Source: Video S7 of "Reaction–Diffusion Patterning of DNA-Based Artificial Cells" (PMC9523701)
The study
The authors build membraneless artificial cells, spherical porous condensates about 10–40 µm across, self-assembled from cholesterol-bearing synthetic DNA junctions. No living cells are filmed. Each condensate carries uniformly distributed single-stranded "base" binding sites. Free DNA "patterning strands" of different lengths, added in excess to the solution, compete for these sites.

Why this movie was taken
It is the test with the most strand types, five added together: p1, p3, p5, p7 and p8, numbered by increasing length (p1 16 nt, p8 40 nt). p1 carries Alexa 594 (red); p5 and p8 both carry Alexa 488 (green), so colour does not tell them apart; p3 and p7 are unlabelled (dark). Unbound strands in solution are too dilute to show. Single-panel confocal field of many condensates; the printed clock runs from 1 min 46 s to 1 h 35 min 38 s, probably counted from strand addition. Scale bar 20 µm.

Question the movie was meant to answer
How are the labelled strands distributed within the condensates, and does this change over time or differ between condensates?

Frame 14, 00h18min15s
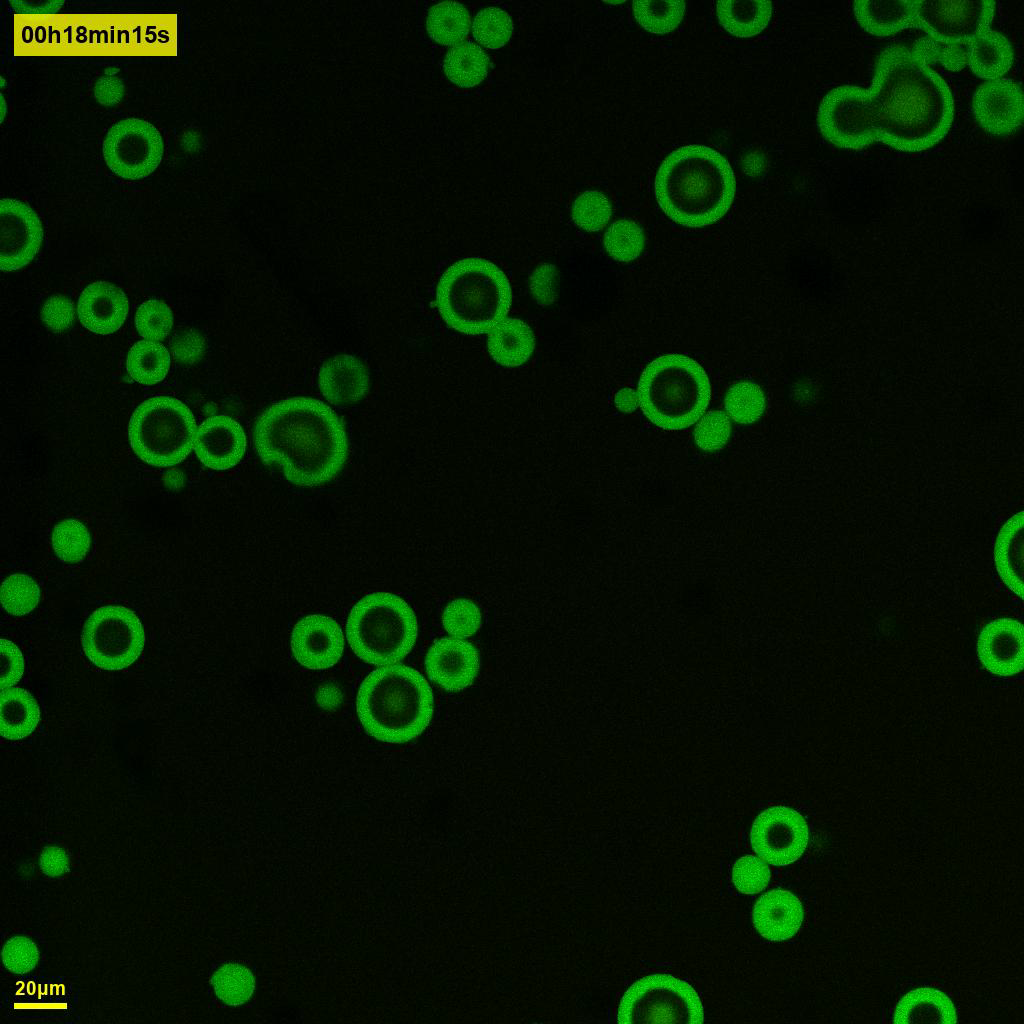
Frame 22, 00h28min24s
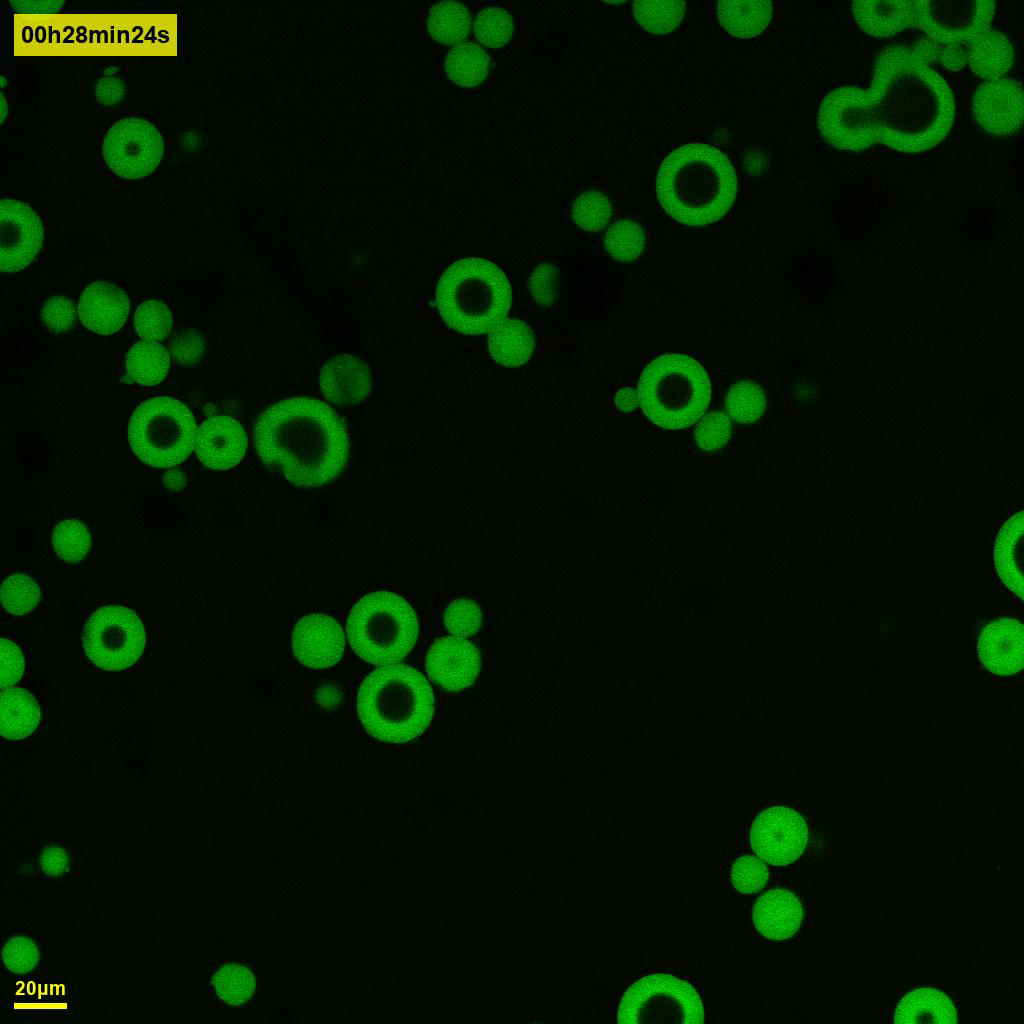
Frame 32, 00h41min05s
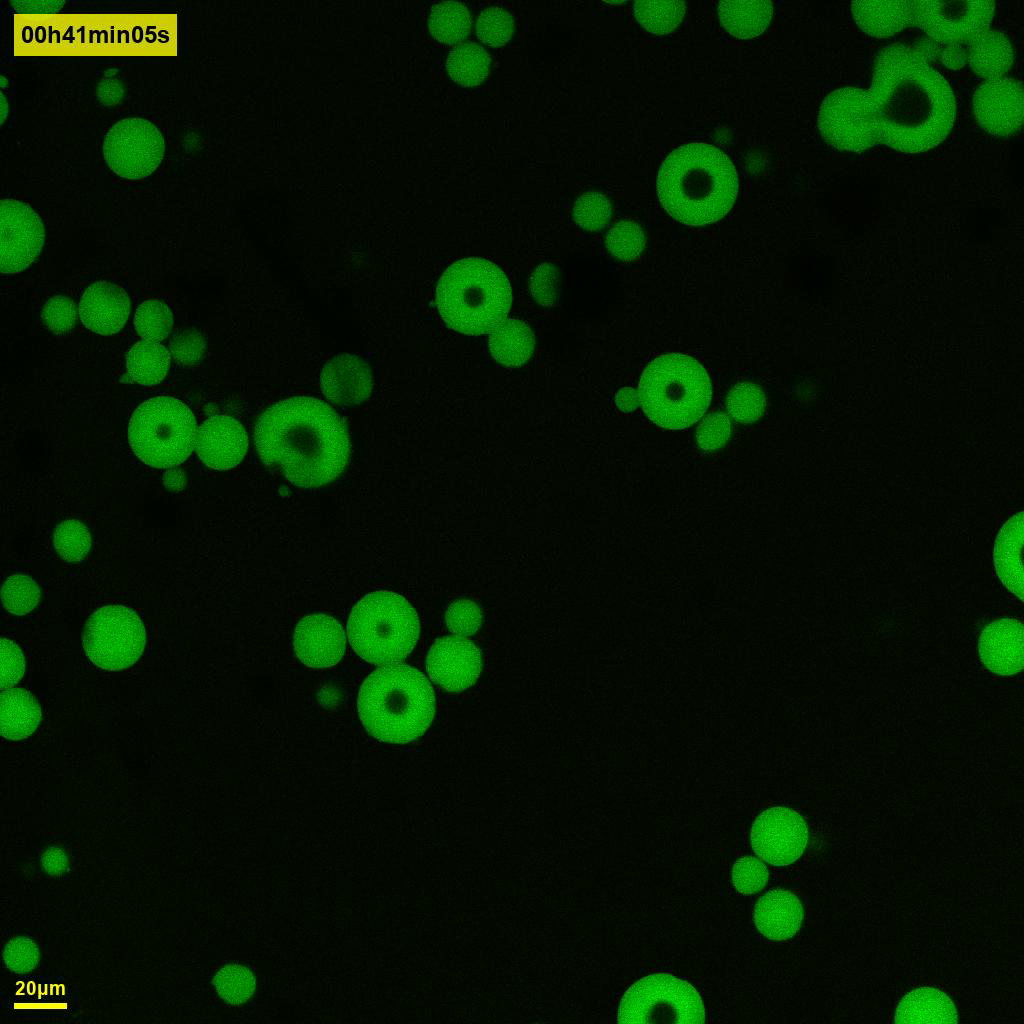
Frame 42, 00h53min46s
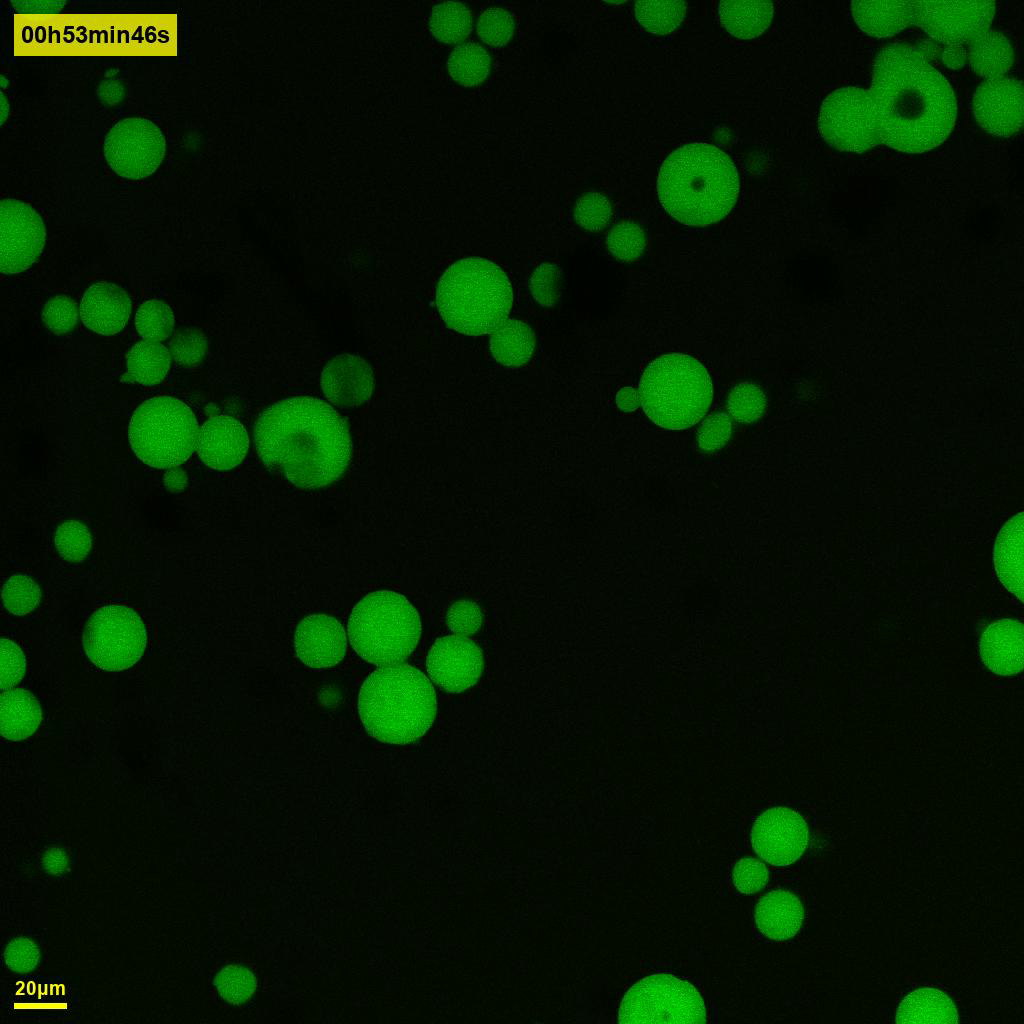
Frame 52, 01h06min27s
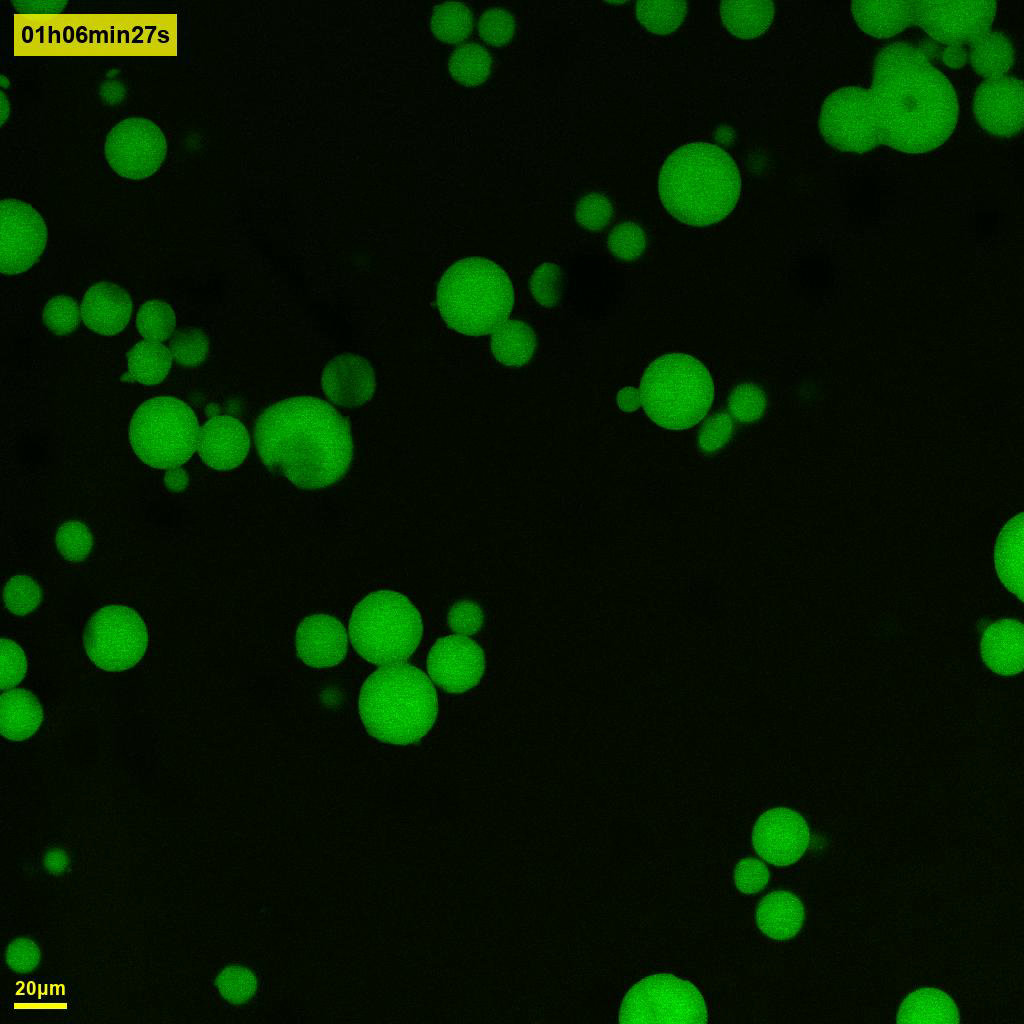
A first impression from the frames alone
The last front speeds up as it converges, and filling time scales with about the square of the radius. The label front, presumably p8 replacing p7, moves at about 0.2-0.3 µm/min around wide cores and about 0.5 µm/min over the last few micrometres. The isolated large condensate and the fused lobe both do this, about 13 min apart. The notes' measurements of 15 condensates (about 12-58 min) give filling time near radius squared, and seven large ones fit a shrinking-core law better than constant speed. Such geometry is known for reacting porous particles. Here it would make layer lifetime predictable from size in a multi-strand competition. The strand identities and the limiting step are inference.

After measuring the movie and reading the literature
Dye front speeds up approaching a droplet's centre
In all seven droplets where it could be measured over the same fractions of the radius, the last DNA front sped up as it closed on the centre; larger droplets took longer, but a radius-squared rule holds only roughly, for the larger droplets of this one movie.

One test the claim needs could not be run: true radii from z-stacks. The movie is a single plane of unknown height, and a fit of all large condensates as floor-resting spheres cut at one common height lets a constant-speed front do nearly as well as shell diffusion in S7 (1.98 against 1.82 min, or 1.78 for in-plane shell plus surface). I therefore keep the speed-up and narrow the rest.

The speed-up is real as seen. Over equal fractions of the radius the last green front moves faster on the inner stretch in 7 of 7 measurable S7 condensates, 11 of 11 in S1, 23 of 24 in S5 and 16 of 17 in S3. In S7 it goes from 0.21-0.25 µm/min around wide cores to 0.41-0.48 at 1.5-3.5 µm; the fused lobe does likewise. Simulated in-plane blur gives at most 1.19 for a ratio observed near 1.6. The paper's equatorial map of the five-strand condensate has the same curve, the main reason to doubt a plane artefact.

The size rule is weaker than claimed. The S7 exponent is 1.46 over 25 condensates, 1.77-1.88 for two better-focused sets of 11, and 1.67 for the eight largest. It is 1.03 in S1 and 1.43 in S5, so near-R² does not repeat. Published two-strand maps, read by eye, run steeper than R² across samples. Size alone does not predict layer lifetime between samples.

The best explanation is diffusion of p8 through the converted shell to a capture front, plus a delay or resistance at the surface. Shell diffusion with a lag wins in 11 of 11 S7 condensates but in only 6 of 13, 6 of 25 and 9 of 29 in S1, S5 and S3; a surface or ramped-boundary term is needed. That matches the ingredients of the authors' model. Limiting step and p7 identity are untested.

The paper plots and models this behaviour in Figs 2 and S4-S7 without, in passages read, naming acceleration or a radius law. PMC12373509 names final-stage acceleration in DNA condensates and explains it by converging fronts. The result is ordinary.

A lead remains: five strands and p8 alone take equal time at 9.5 µm, but five take 1.42 times longer at 15 µm. With one field each, five large p8-only condensates and plane height uncertain, it is only a lead.

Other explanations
1) Constant-speed front viewed off the equator (about 15%). For single curves it fits as well as shell plus surface (rms 0.03-0.11), needing offsets of 3-5.5 µm and speeds 0.18-0.31. I then ran the fairer test, spheres on a floor cut at one common height: S7 1.98 min rms at h=17.25 µm, against 1.82 for shell plus lag at its best h and 1.78 for in-plane shell plus surface; S3 is a tie (1.32-1.35), S5 2.49 against 2.34, S1 1.61 against 1.03. So not excluded by the movie alone. Against it: the published R about 15 µm five-strand map, from a hand-picked equatorial slice, bends the same way. 
2) Blur alone (about 3%): ratio at most 1.19. 
3) External supply alone (about 2%): worst global fit in S7. 
4) Interface reaction or constant speed in plane, alone (about 7%): no reason for speed-up beyond blur; worse in all S7 condensates but often better than shell-plus-lag elsewhere. 
5) Ballistic swelling front of PMC12373509 (about 3%): most isolated condensates change apparent radius by only about 2-5%; lattice spacing is unchanged on base-strand binding.

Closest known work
PMC12373509 (opened) is nearest: a DNA invader front in DNA condensates, linear in time, with an explicit final-stage acceleration put down to converging fronts and smaller remaining area. It differs in one invader and swelling, arrested-to-dynamic condensates. PMC9523701 (opened): same data; curved fronts plotted and modelled. PMC11583213 (opened): inward RNA fronts in related nanostar condensates, no radius law in passages returned. Shrinking-core kinetics is textbook (PMC8659230, abstract only). Left as new: only the counts and per-size closure times in this five-strand field.

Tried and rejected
First area-threshold tracker left false cores in touching condensates; replaced. Blur and offset simulated. Constant-speed, external, surface-only, lag and ramped-boundary laws compared. Common plane height tested: did not exclude the off-plane rival, so its probability was raised. S8 rejected as independent, so its fixed-centre radii are not used. Exponent 1.98 for R>9.5 included a dim doublet and was replaced by 1.77. Literature searches found no radius-squared test in multi-strand DNA condensates: weak evidence of absence.

